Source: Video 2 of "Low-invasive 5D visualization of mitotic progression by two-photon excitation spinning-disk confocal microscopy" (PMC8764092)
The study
The authors build a two-photon spinning-disk microscope that switches between two near-infrared lasers and splits the emitted light, giving four channels. They test it on dividing human HeLa cells and tobacco BY-2 cells, using linear unmixing to calculate a separate image for each fluorophore.

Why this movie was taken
It is the three-colour test in living tobacco BY-2 cells, which are larger than mammalian cells. The stable line expresses H2B-sGFP (chromosomes), mCitrine-β-tubulin (microtubules) and mCherry-CenH3 (centromeres). The text gives no display colours; from the frames, magenta is probably chromosomes, green microtubules and the pale cyan-white dots centromeres. Single panel: a 3D rendering in a wireframe box, from stacks 30 µm thick with 0.5 µm steps, excited at 920 and 1040 nm. One volume every 60 s for 60 min; the printed clock runs from 00.0 to 60.0 min. Each time point seems to be repeated about three times in the file. No scale bar.

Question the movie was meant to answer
How do the shape and arrangement of chromosomes, centromeres and microtubules change in 3D over time in a dividing plant cell?

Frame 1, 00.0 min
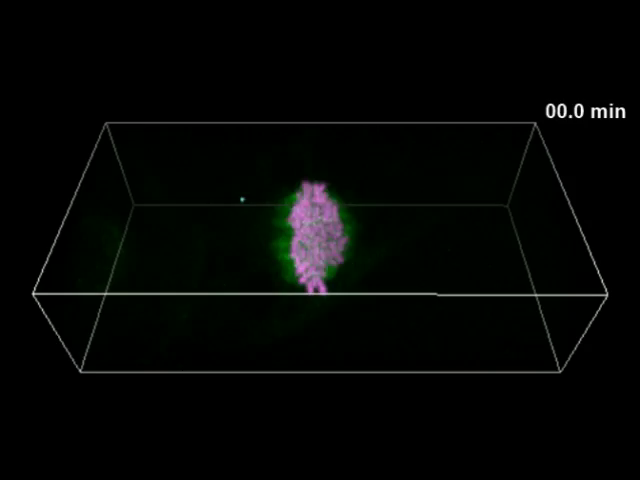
This is a dividing tobacco BY-2 cell, in which three parts of the division machinery can be followed together: H2B-sGFP marks chromatin, mCitrine-β-tubulin marks microtubules, and mCherry-CenH3 marks centromeric chromatin, where kinetochores assemble and spindle fibres attach. Plant cells build a spindle without centrosomes. In plant mitosis generally, kinetochore fibres from the two half-spindles hold sister chromatids under opposing tension until cohesin is cleaved. The sisters then move apart, and a second microtubule array, the phragmoplast, guides vesicles that build a new cell wall between the daughter nuclei. Volumes taken every minute for an hour should show how these three structures rearrange relative to one another in 3D.

The cell is now in metaphase or very close to it. Its condensed chromosomes form one compact plate with rod-like arms protruding at the edges, and microtubules flank both faces as a short, broad spindle. The faint CenH3 signal lies mostly within the chromosome mass, consistent with centromeres held near the equator, though overlying chromatin obscures many of them. Paired arms at the plate's two ends may be sister chromatids or neighbouring chromosomes. No two separate chromosome sets are visible, so anaphase separation is not yet evident; one time point cannot show whether all chromosomes are correctly attached.

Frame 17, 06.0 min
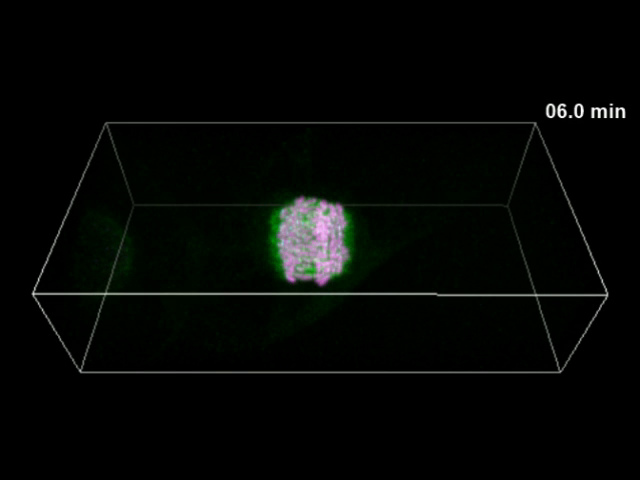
The cell has entered anaphase: its sister chromatids are now moving apart as two sets. For about three minutes the plate held its metaphase form, with only its protruding arms shifting. By 4 min those arms were being drawn inward, by 5 min the chromatin had shortened along the equator by about 10%, and between 5 and 6 min it widened along the spindle axis by roughly 15%. At 6 min a partial gap shows between two chromatin bands, with tubulin signal inside it, probably interzonal microtubules.

This quick change after a steady plate fits the known switch in which APC/C activates separase, which cleaves cohesin across all chromosomes almost together. The microtubule array itself lengthens by roughly 15% between 3 and 6 min, about as much in distance as the chromatin spreads, while the microtubule zones outside the chromatin keep much the same width. This first step therefore looks more like spindle elongation (anaphase B) than kinetochore fibres clearly shortening (anaphase A), though both may act. Some CenH3 dots now lie along a pole-facing edge, consistent with centromeres leading and arms trailing. The sets still overlap in this view, so complete separation of every pair cannot be judged.

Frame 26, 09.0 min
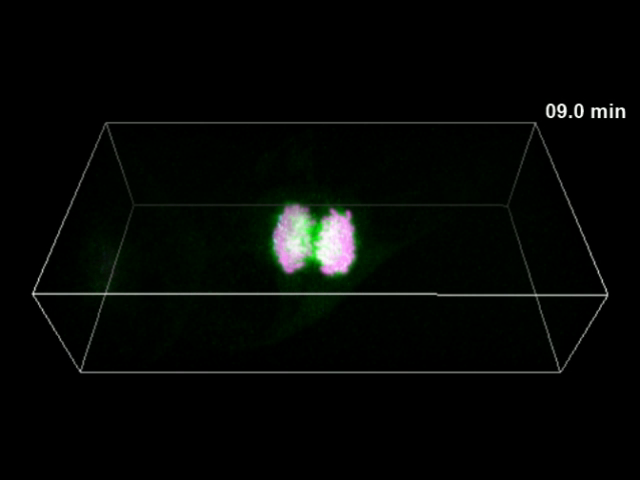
The cell has moved into late anaphase, and its sister chromatids now form two separate sets with no obvious chromatin bridge between them. The midzone gap was patchy at 7 min, cut in deeply by 8 min and was continuous by 9 min. The sets' outer faces moved apart by about a quarter, almost all of it by 8 min, and the microtubule array lengthened by another 10% or so in the same two minutes, so spindle elongation (anaphase B) contributes to separation. The later widening of the gap came mostly from trailing arms being drawn in as each set compacted and narrowed along the equator. CenH3 dots line the pole-facing edge of one set, strengthening the case that centromeres lead.

Tubulin outside the sets has dimmed to a thin rim, as expected when kinetochore fibres have nearly finished shortening, while it has brightened between them and over their inward-facing sides. Imperfect GFP–Citrine unmixing may add to that overlap. The midzone microtubules are probably interzonal bundles beginning to form a phragmoplast. In other plant cells, MAP65 proteins crosslink such antiparallel microtubules.

A dim neighbouring cell at the edge of the field changes too: the tubulin shell around its nucleus fades and collapses inward from 6 to 9 min, probably because its nuclear envelope breaks down at the end of prophase.

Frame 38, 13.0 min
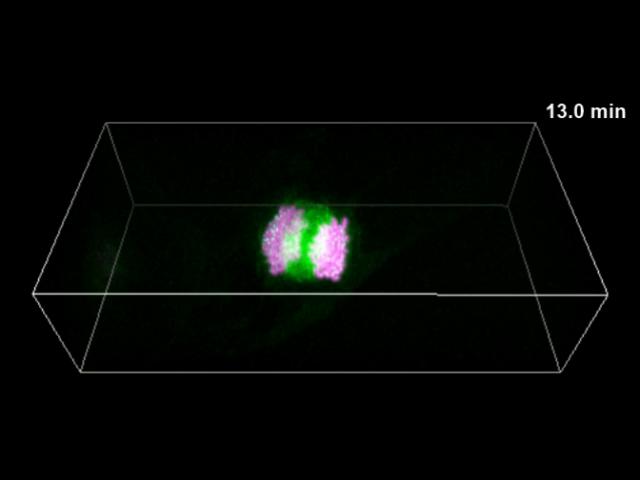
The cell is passing from late anaphase into early telophase and is building its phragmoplast, the microtubule array that will guide cell-plate assembly. At 9 min tubulin filled only a narrow gap. It reached the margins of the chromosome sets by 10-11 min, and by 13 min it forms a dense barrel bulging slightly past them, which strengthens the earlier phragmoplast reading. Meanwhile, tubulin fades from the poleward rims and retreats from the pole-facing parts of the chromatin, as expected if kinetochore fibres disassemble. The midzone probably grows from leftover interzonal microtubules plus new nucleation, which in other plant cells involves augmin and γ-tubulin, using tubulin recycled from the spindle.

The outer faces of the two sets separate only slightly further, so midzone growth here involves little spindle elongation (anaphase B). The division axis tilts a little, perhaps helping expose more CenH3 dots across one set's pole-facing surface. Chromatin remains condensed, and the cell plate itself is unlabelled.

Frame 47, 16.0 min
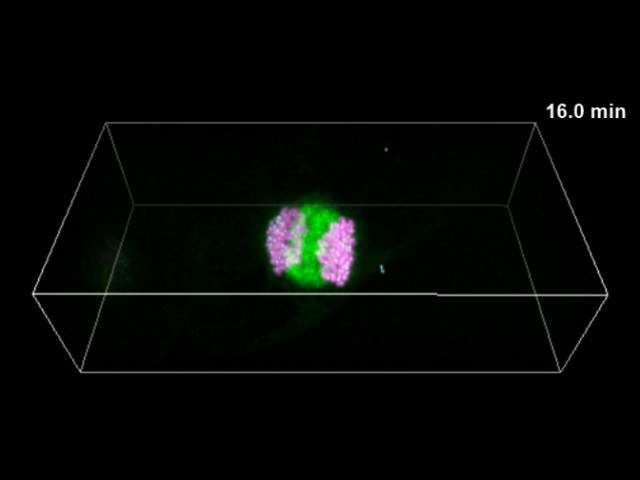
The cell is enlarging its early phragmoplast and giving it more room between the daughter chromosome sets. The tubulin-filled gap widens by roughly 40% over the three minutes. The sets' outer faces move only slightly farther apart, so the gap seems to gain from both slight further separation and compaction of the chromatin's inward side. Tubulin also thins over the inward-facing chromatin, especially in one set, leaving the packed chromosome arms clearer. Probably the remaining spindle microtubules among the arms are disassembling, while the midzone array grows by new nucleation and polymerisation.

The array bulges a little more at its flanks but stays filled at its centre, so it has not become the hollow ring that forms in other plant cells as the cell plate expands outward. CenH3 dots still mark one set's pole-facing side, so centromeres keep their anaphase polarity. Chromatin shows no clear decondensation.

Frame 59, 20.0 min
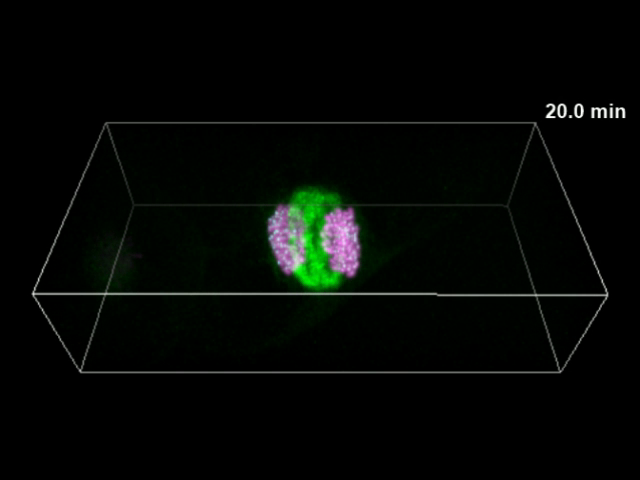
The cell is now expanding its phragmoplast outward, in the direction the future cell plate must grow to reach the side walls. From 17 min onward the tubulin array lengthens gradually along the equator, by roughly a fifth overall, and by 20 min it projects clearly beyond both chromosome sets. The gap between the sets' inner faces widens by about half to 18 min, but their outer faces barely separate further, so this is growth of the array rather than spindle elongation. Probably new microtubules nucleate and polymerise at its margins.

By 18-19 min tubulin becomes patchy in the interior, and at 20 min a dark cleft lies there while the margins stay bright. This may be the start of central disassembly, which in other plant cells follows cell-plate assembly and turns the array into a ring.

The daughter sets also turn, by nearly 20° in this view, most visibly between 19 and 20 min, and the earlier tilt largely levels out. The cell margin beyond the second set stays put, so the division apparatus itself is rotating inside the cell. In other BY-2 cells, tilted spindles are corrected during cytokinesis (PMC1087477), which could be happening here; the turn also helps expose the cleft.

CenH3 dots are now clearer on the second set, including its pole-facing edge, suggesting both sets retain anaphase polarity. Chromatin remains condensed.

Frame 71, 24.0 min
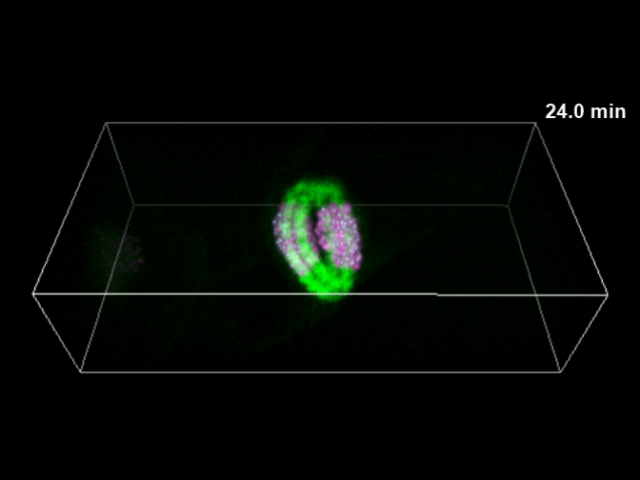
The cell is converting its phragmoplast from a filled barrel into a hollow ring while turning the whole division apparatus. The interior cleft seen at 20 min lengthens by 22 min and widens over the next two minutes into a clear oval opening edged by tubulin, strengthening the reading of central disassembly. The ring and both chromosome sets rotate together by another 10° or so in this view, while the cell margin stays in place. This real rotation also tips the ring partly face-on, which helps expose the opening and makes the two chromosome sets appear closer. In other BY-2 cells, microtubules from the former spindle poles reach the cortex during such phragmoplast tilting and may help align the plate (PMC1087477); none is resolved here.

Meanwhile, the array lengthens steadily along the equator by about 15%, so microtubules are probably lost inside while new ones form at the outer margin. In other plant cells this turnover follows cell-plate maturation and carries vesicle delivery outward.

From 22 min, the ring arc crossing one set resolves into two parallel tubulin bands. The thin gap between them may be the midline where the opposing half-arrays meet at the cell plate, but that plate is unlabelled. Chromatin remains condensed, and CenH3 dots still lie along the sets' pole-facing edges.

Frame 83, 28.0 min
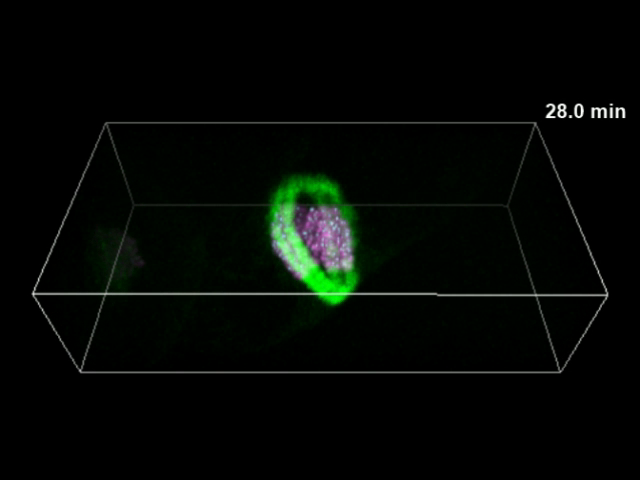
The cell is widening its phragmoplast ring, so that microtubules now extend past the daughter chromosome sets on nearly every side, and it keeps rotating the ring and nuclei together. The central opening reaches farther toward both ends of the ring, and the upper arc thins. This is as expected if microtubules are still being lost inside and added at the outer margin, leaving the array where the cell plate is still growing.

The ring lengthens only about 8% along its long axis, while that axis swings by roughly 15° in this view, nearly 4° per minute. The cell margin does not move, so the rotation belongs to the division apparatus; it may be aligning the plate with its attachment site. From 26 min tubulin emerges beyond the outer edge of one set, and by 28 min a nearly complete loop is visible. The same rotation brings the ring more face-on and the sets closer in projection, so the ring's apparent widening overstates growth. The midline gap also becomes harder to see on the near arc, probably because the arc has turned rather than because its half-arrays have merged.

Chromatin remains coarse and condensed, and CenH3 dots stay discrete, so nuclear reformation still shows no clear sign in these markers.

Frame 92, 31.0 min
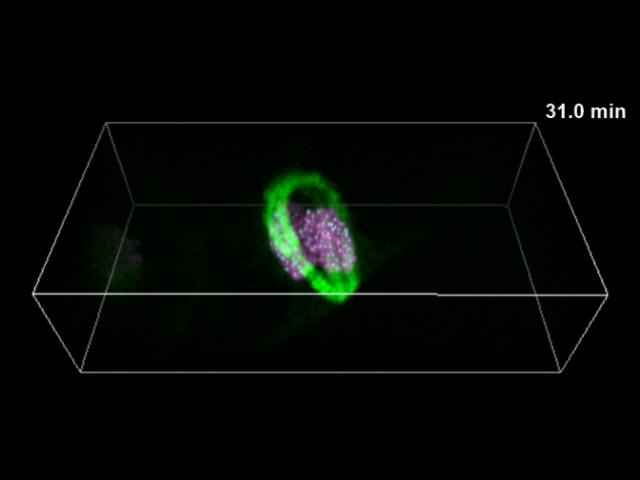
The phragmoplast is now thinning into a narrower ring more than it is growing outward. Over these three minutes its long axis extends only about 3-5%, mostly at one end, while the central opening enlarges, the tubulin band narrows, most clearly along the near and lower arcs, and the ring's total tubulin signal falls by about 14%. Microtubule loss along the inner side therefore probably outpaces addition at the outer margin; shorter microtubules along the division axis could also narrow the band. The ring still looks closed, so the array remains organised as it thins, though its far arc dims markedly in the last minute.

The rotation of the ring continues but slows to about 2° per minute, and the spacing of the two sets in projection no longer shrinks. Turning therefore explains little of the thinning.

As the near arc narrows and shifts, more of one chromosome set emerges at its lower end. The other set looks slightly rounder and more evenly packed, perhaps an early step toward a nucleus, but chromatin shows no clear decondensation. CenH3 dots stay discrete across both sets, so their centromeres have not visibly dispersed or regrouped.

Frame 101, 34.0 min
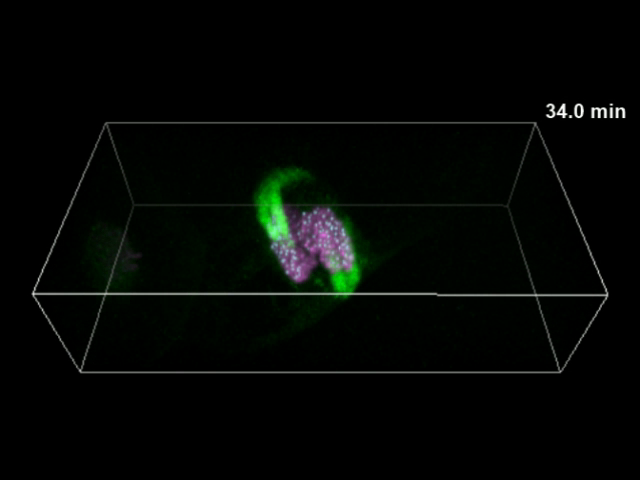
The phragmoplast is now breaking up: its closed ring opens at two roughly opposite places, leaving two separate arcs. The far side loses most of its tubulin within the first minute. The near side thins and becomes beaded by 32 min, is reduced to a short fragment by 33 min and leaves only a trace at 34 min, while tubulin stays dense at the ring's two ends. This is much faster than the earlier thinning, which now looks like its prelude.

In other plant cells, phragmoplast microtubules disassemble locally where the cell plate reaches the parental wall, so the cell has probably joined plate to wall on two sides first. Neither plate nor wall is labelled, and a widening ring leaving the 30 µm stack could also open gaps, though the fading fragments favour disassembly on the near side.

With tubulin gone, one set shows CenH3 dots on its pole-facing side and few on its inward lobe, so centromere polarity persists. Decondensation is still not clear.

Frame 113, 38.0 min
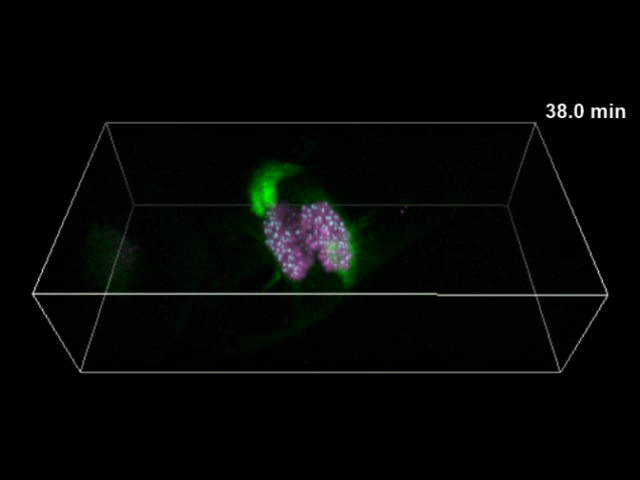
The cell is dismantling what remains of its phragmoplast unevenly, losing one arc much sooner than the other. The arc beyond the lower end of the sets stays dense until 36 min, dims at 37 and is only a faint rim by 38. The opposite arc shortens from both ends, uncovering one chromosome set, but its remaining tubulin stays bright while its outer edge creeps outward. This fits cytokinesis finishing side by side, with the last arc probably still serving plate growth, though plate and wall remain unlabelled.

Thin tubulin strands become visible near both sets, faintly at 37 min and more clearly at 38. In Arabidopsis, γ-tubulin complex proteins gather around the daughter nuclei late in cytokinesis, before the phragmoplast fuses with the parental cortex (PMC3212562), so the cell may be starting its interphase array, perhaps with recycled tubulin. In other BY-2 cells, however, microtubules already grow from the former spindle poles to the cortex while the phragmoplast is expanding and may help guide the plate (PMC1087477). The strands could be that guiding population becoming visible as the brighter ring fades.

The uncovered set carries many CenH3 dots along its pole-facing side, so centromere polarity persists. The chromatin looks slightly more even, but decondensation remains uncertain.

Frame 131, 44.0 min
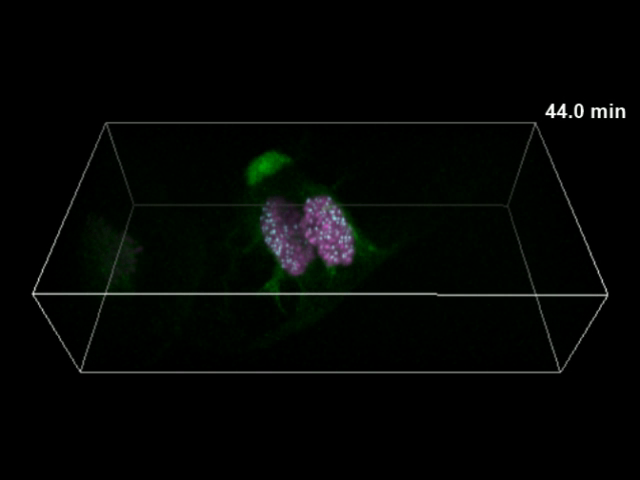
The cell is finishing its phragmoplast while building its interphase microtubule array. What remains of the lower arc, including tubulin overlying one chromosome set, fades by 41 min. The surviving arc shrinks gradually to a short, dimmer cap: its inner end retreats from the neighbouring set, leaving a clear gap, while its outer edge creeps farther outward. This supports one-sided late cytokinesis, with microtubules probably still lost behind the edge and added ahead of it, toward a last stretch of unjoined wall.

Meanwhile tubulin strands radiate from both sets' surroundings, strengthening the earlier reading. One strand lengthens away from the pole-facing side of one set by 40-41 min, then dims by 43-44 min; others persist below the second set. They are probably dynamic bundles, nucleated at the nuclear surface and reaching through cytoplasm toward the cortex.

CenH3 dots remain discrete and plentiful on the pole-facing sides. The chromatin outlines look slightly smoother, but grainy texture persists, so decondensation is slow at best.

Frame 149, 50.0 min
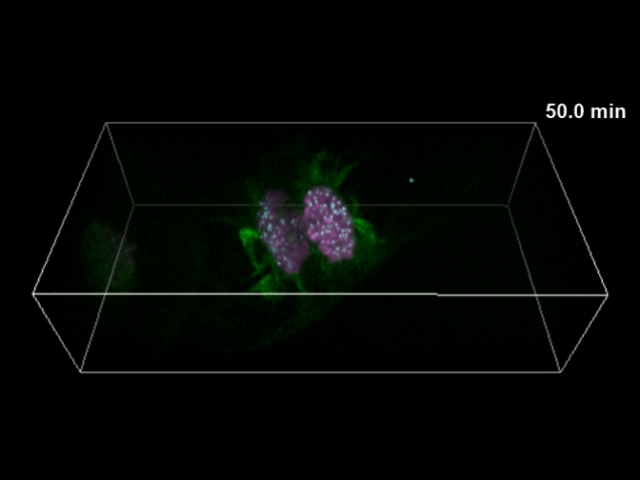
The cell dismantles the last of its phragmoplast and turns more of its tubulin into arrays radiating from both daughter nuclei. The remaining arc shrinks mostly from its inner side, is a thin sliver by 48 min and is gone at 50. Disappearing at its outermost position, it fits the last stretch of cell plate reaching the parental wall. Cytokinesis is therefore probably complete or nearly so, though fusion itself is unlabelled.

As the arc fades, bundles multiply around both chromosome sets, mainly from 46-47 min. They spread from the poleward sides and ends, and by 50 min some are thick and bent beside each set. In other BY-2 cells, γ-tubulin at the nuclear surface nucleates such microtubules, which help rebuild the cortical array. Freed tubulin may feed this growth, but the timing alone cannot show it.

The second set now looks slightly broader and smoother-edged, perhaps early nuclear expansion. CenH3 dots stay discrete, and chromatin remains grainy.

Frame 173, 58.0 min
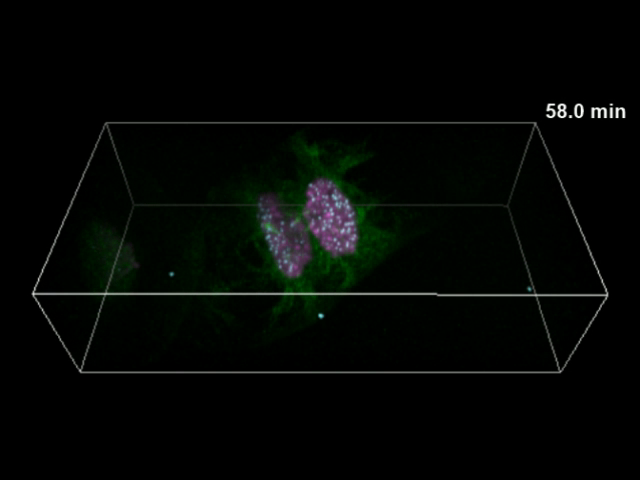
The cell is spreading its new microtubules from a few thick bundles into a finer network through the cytoplasm around both daughter nuclei. Bundles on the poleward side of the first set are thick at 50-51 min, break into shorter pieces by 52 min and lie close against or over the chromatin from 53-54 min. By 56-58 min thinner tubulin strands and haze reach farther beyond the sets' ends and into the surrounding cytoplasm. Bundle turnover with continued nucleation at the nuclear surface is the likely cause, as in other BY-2 cells repopulating their cortex, but no ordered cortical array is resolved here.

No phragmoplast arc returns, which supports cytokinesis being over. Tubulin between the sets is almost absent at 50 min and rises steadily from 51 min, so the new network is probably filling the space on the plate-facing sides of the nuclei too.

The nuclei shift as the network grows: the second set moves past the first by about a tenth of a nuclear length, mostly between 51 and 54 min, turning the line between them by nearly 10° and widening their spacing in this view by almost 10%. Microtubules pushing or pulling on the nuclei could do this, but no force is shown. The sets themselves grow little. A dim patch in the first set's chromatin could be a reforming nucleolus, but surface shape could also explain it. Discrete CenH3 dots persist, still dense along the first set's pole-facing side, so centromeres keep their anaphase (Rabl-like) polarity.

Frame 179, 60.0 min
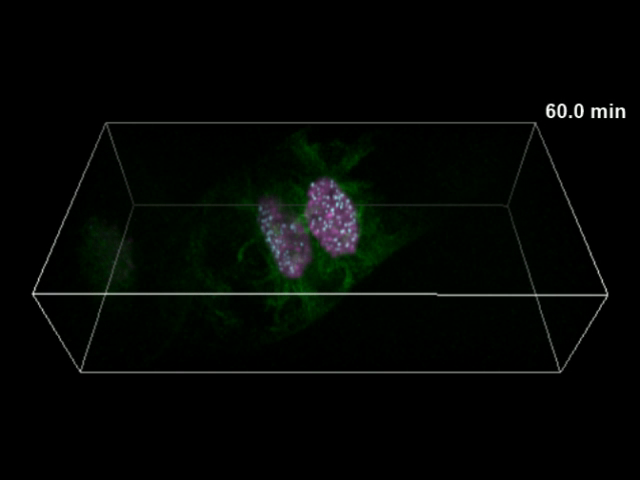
The daughter cells keep remodelling their interphase microtubules while the nuclei stay almost still. Around the second set, a curved tubulin bundle beneath the chromatin changes shape each minute. On the first set's poleward side, fine strands at 59 min give way to a distinct bent bundle at 60, while tubulin lying over that set's chromatin dims. Turnover and sliding of bundles between nucleus and cortex probably explain this, though bundles bending or moving would look similar. The network ends along a fairly straight margin beyond the second set, probably the cell cortex, but no ordered cortical array is resolved.

Both chromatin sets keep their size, spacing and grainy texture. The dim patch in the first set persists, and the second set also holds small dark patches in its H2B signal. Lasting patches in both sets fit nucleoli beginning to reform, but without a nucleolar marker they could equally be gaps between still-compact chromosomes. CenH3 dots hold nearly the same positions, still concentrated along the first set's pole-facing side. Centromere polarity therefore outlasts the phragmoplast by at least ten minutes, and full chromatin decondensation is not seen within the hour.

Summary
This BY-2 cell uses tubulin for successive tasks: separating chromosomes, guiding cell-plate assembly and rebuilding the interphase array. From 0 to about 3 min, a short spindle held the chromosomes in a metaphase plate. The sister chromatids began separating at 5-6 min, as the spindle lengthened by about a quarter, and formed two clear sets by 9 min, with centromeres leading. As tubulin faded from the poleward rims, the midzone filled into a barrel-shaped phragmoplast by 13 min and widened by 16-18 min. The barrel hollowed from about 20 min into a nearly complete ring by 28 min, probably through microtubule loss inside and addition outside. Over the same period the ring and both chromosome sets rotated together inside the cell. The ring thinned, then broke at 32-34 min. One remaining arc faded by 41 min and the last disappeared by 50 min, probably as the unlabelled plate joined the parental wall. Microtubule strands near the daughter chromatin appeared from 37-38 min and spread into a cytoplasmic network by 60 min. Chromatin stayed grainy throughout, although its H2B signal weakened steadily after about 12 min as its outline broadened, from early loosening, bleaching or both.

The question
The movie answers the question clearly for overall order and shape, and partly for detail. One chromosome plate becomes two sets (0-9 min) that compact, turn and later look smoother. Their spacing in this view shrinks as they rotate (18-28 min), then grows again by about 40% between 34 and 60 min; true separation and turning cannot be told apart without depth measurements. Microtubules change from spindle to barrel (16 min), ring (28 min), isolated arc (44 min) and radiating network (60 min). Centromeres lie mostly within the plate at first, then along pole-facing sides, most convincingly on the first set at 44 and 60 min. Rotation and overlap limit measurements of growth and separation. Individual kinetochore attachments, centromere pairs, the cell plate and an ordered cortical array are not resolved. Only one cell is followed in full; a dim neighbour at the edge of the field loses its perinuclear tubulin shell at 6-9 min and shows condensed chromosome arms from about 20 min, so it probably entered mitosis as this cell left it.

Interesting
The division apparatus rotates, with the ring swinging more than 20° in this view between 20 and 28 min while the cell margin stays put. It may be correcting a tilted spindle, as described in other BY-2 cells (PMC1087477). I am confident of the rotation but not of its purpose. Marking the cortical division site would show whether the ring turns toward it.

The phragmoplast finishes unevenly: its last arc outlasts the first breaks by more than 15 min. The nuclei may lie off-centre, so the plate meets the nearest wall first. I am confident of the uneven loss but only moderately confident of the cause. FM4-64-labelled membranes and a wall marker, imaged in deeper stacks across many cells, would test it.

Strands near the daughter chromatin appear while phragmoplast arcs remain. They may be the start of the interphase array, or microtubules that already link nuclei to cortex during plate guidance in BY-2 (PMC1087477). The overlap is clear, but the role and tubulin source are speculative. Tracking EB1 and γ-tubulin would locate nucleation, and photoconverting phragmoplast tubulin would test recycling.

Centromeres remain concentrated on the first set's pole-facing side to 60 min. Anaphase may set a lasting Rabl-like nuclear order, or centromeres may be tethered to the envelope. I am fairly confident for that set, less so for the other. Imaging into G1 with telomere and envelope markers, with and without microtubule depolymerisation after anaphase, would help distinguish these.

